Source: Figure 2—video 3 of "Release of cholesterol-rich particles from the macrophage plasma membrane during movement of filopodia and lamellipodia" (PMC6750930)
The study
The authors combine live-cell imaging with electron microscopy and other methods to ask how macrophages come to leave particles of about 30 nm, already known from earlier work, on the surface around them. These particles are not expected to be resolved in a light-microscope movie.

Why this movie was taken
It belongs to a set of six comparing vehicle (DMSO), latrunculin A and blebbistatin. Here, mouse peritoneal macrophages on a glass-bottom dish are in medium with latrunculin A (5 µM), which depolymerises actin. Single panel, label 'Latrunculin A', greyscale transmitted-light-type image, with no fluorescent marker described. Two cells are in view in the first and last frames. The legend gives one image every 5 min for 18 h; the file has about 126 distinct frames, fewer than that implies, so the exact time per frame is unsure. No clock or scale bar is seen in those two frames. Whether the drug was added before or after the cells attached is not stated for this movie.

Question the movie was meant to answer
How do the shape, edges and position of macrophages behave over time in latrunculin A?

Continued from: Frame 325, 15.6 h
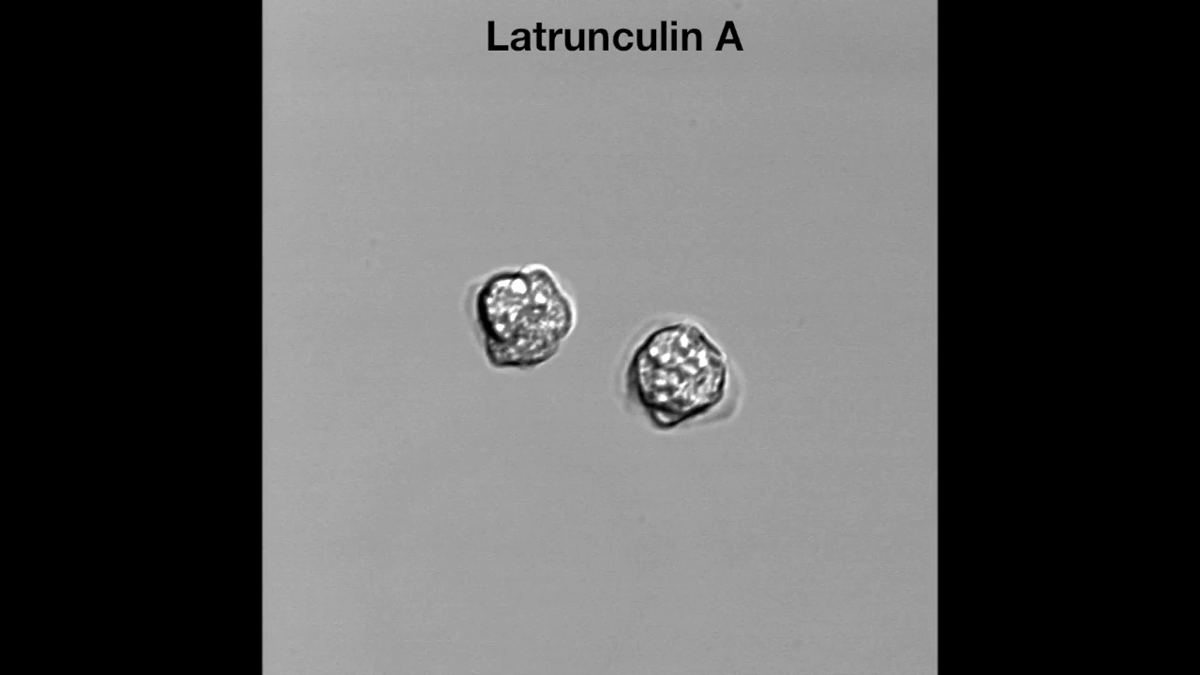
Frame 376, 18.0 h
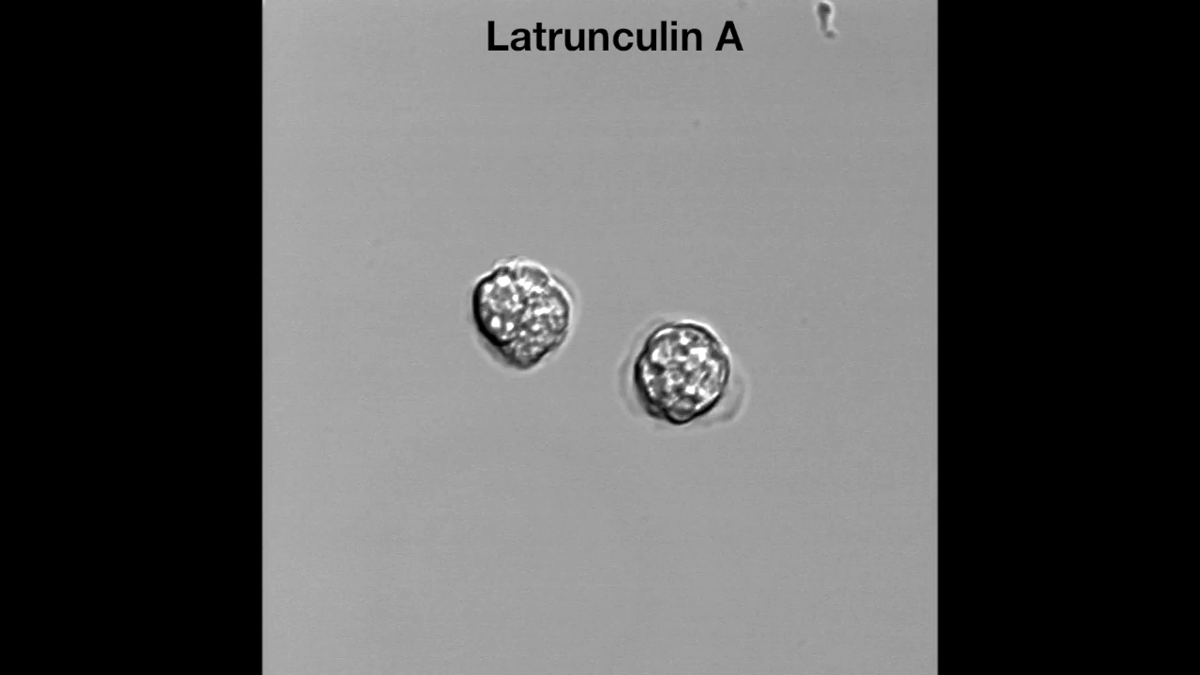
Through the end of the recording, the macrophages remain attached and compact, without a lamella or sustained crawling. Relative to the specks, the neighbour's anchored skirt keeps its place while the cell body rounds within it. A small clear cap rose at its top and flattened within minutes, leaving only a creased lower corner, as expected for weak, reversible blebbing.

The other macrophage lost its deep upper notch and far-flank indentation, becoming a teardrop with a pointed base. Small clear blebs then returned at its top. Its far-flank veil looks reduced, but mainly because the cell body has moved out toward it by about a tenth of a diameter. The veil's outer edge held its place until at least about 17 h, so the movie does not show the veil withdrawing. A thin crescent also shows from time to time on the flank toward the neighbour. A lasting skirt on this cell therefore remains plausible, though the body's edge now hides most of it.

Moving granules and intact outlines argue against general collapse, though viability is not measured. Edges thus still fluctuate and keep thin rims of membrane, but neither cell makes a broad lamella or retracts a spread edge, consistent with actin loss; only comparison with DMSO can attribute this to the drug, and particle release remains unseen.

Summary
Macrophages spread and crawl by assembling branched actin at their edges and retracting with myosin II. Latrunculin A binds actin monomers, so filaments are lost as they turn over. Both cells began compact (0.0 h) and stayed so to 18.0 h, without a broad lamella or net crawling; neither body ended more than about a tenth of a diameter from its start, and much of their apparent movement was shared with background specks. Their margins still fluctuated. The neighbour's pointed corner pulled in at about 1.7–2.0 h, the smoother cell's upper crease opened and relaxed repeatedly (0.4, 3.5 and 15.6 h), and clear caps swelled and flattened, probably as weak blebs over a poorly supported cortex. Granules rearranged throughout, perhaps by microtubule transport or passive mixing.

One change was gradual. The neighbour had a faint far-flank veil from the first images, and a thin granule-free rim then crept outward around most of the cell, by about 10–15% of a body diameter on several flanks. By 18 h its footprint had grown by more than a quarter, although the granular body hardly widened. The loop was distinct at 7–8 h and most exposed at 13.0 h, when the body drew away from it; the rim had nearly stopped by then. The smoother cell gained a narrower far-flank rim from about 13 h, which its body had largely covered again by the end.

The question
In latrunculin A, these macrophages stay rounded and in place for the whole recording. Their edges show small reversible bulges and folds and a very slow creep of thin membrane, but no ruffling lamella and no retraction of a spread edge (0.0, 3.5, 13.0 and 18.0 h). Edge activity is therefore altered rather than abolished. The companion movies support a drug effect: in both DMSO movies elongated cells extend and withdraw broad lamellae, one moving its body several cell widths, and initially round cells put out ruffling edges. In a second latrunculin movie two more cells stay compact and also gain thin, slow rims. A blebbistatin-treated cell instead keeps a broad flat skirt. The number of cells is small, and the timing of drug addition is unknown. Particle release cannot be judged here, and the time scale is approximate: the 126 distinct images would span only about 10.5 h if they were 5 min apart.

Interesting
1. The neighbour's skirt crept outward at roughly 1% of a cell diameter per hour, then kept its place from 13.0 to 18.0 h while the body rocked by about a tenth of a diameter within it. I am confident that it grew and persisted, but less so about its cause. It could be passive wetting of the glass by adhesive membrane, microtubule-supported spreading, residual actin, or blebs unable to retract. Other cells with actin assembly blocked by cytochalasin still spread, but reach a smaller area than controls (PMC6310885). Interference reflection microscopy with membrane, integrin and F-actin labels, with and without nocodazole, would separate these; electron microscopy could show whether particles lie beneath it.

2. The smoother cell's upper crease reopened at about the same site over many hours, although folds also formed elsewhere (9.6 h). This may mark a persistent fold or a gap in residual cortex, or simply nuclear shape or cell rotation. My confidence is moderate to low. Three-dimensional imaging of membrane, nucleus, F-actin and myosin II would separate these, and adding blebbistatin would test for contractility.

3. Granules stayed mobile throughout. Microtubule motors could be moving them, although rotation and focus contribute. I am confident that they rearrange, but not about the mechanism. Lysosome tracking with nocodazole, alongside a viability dye, would test it.

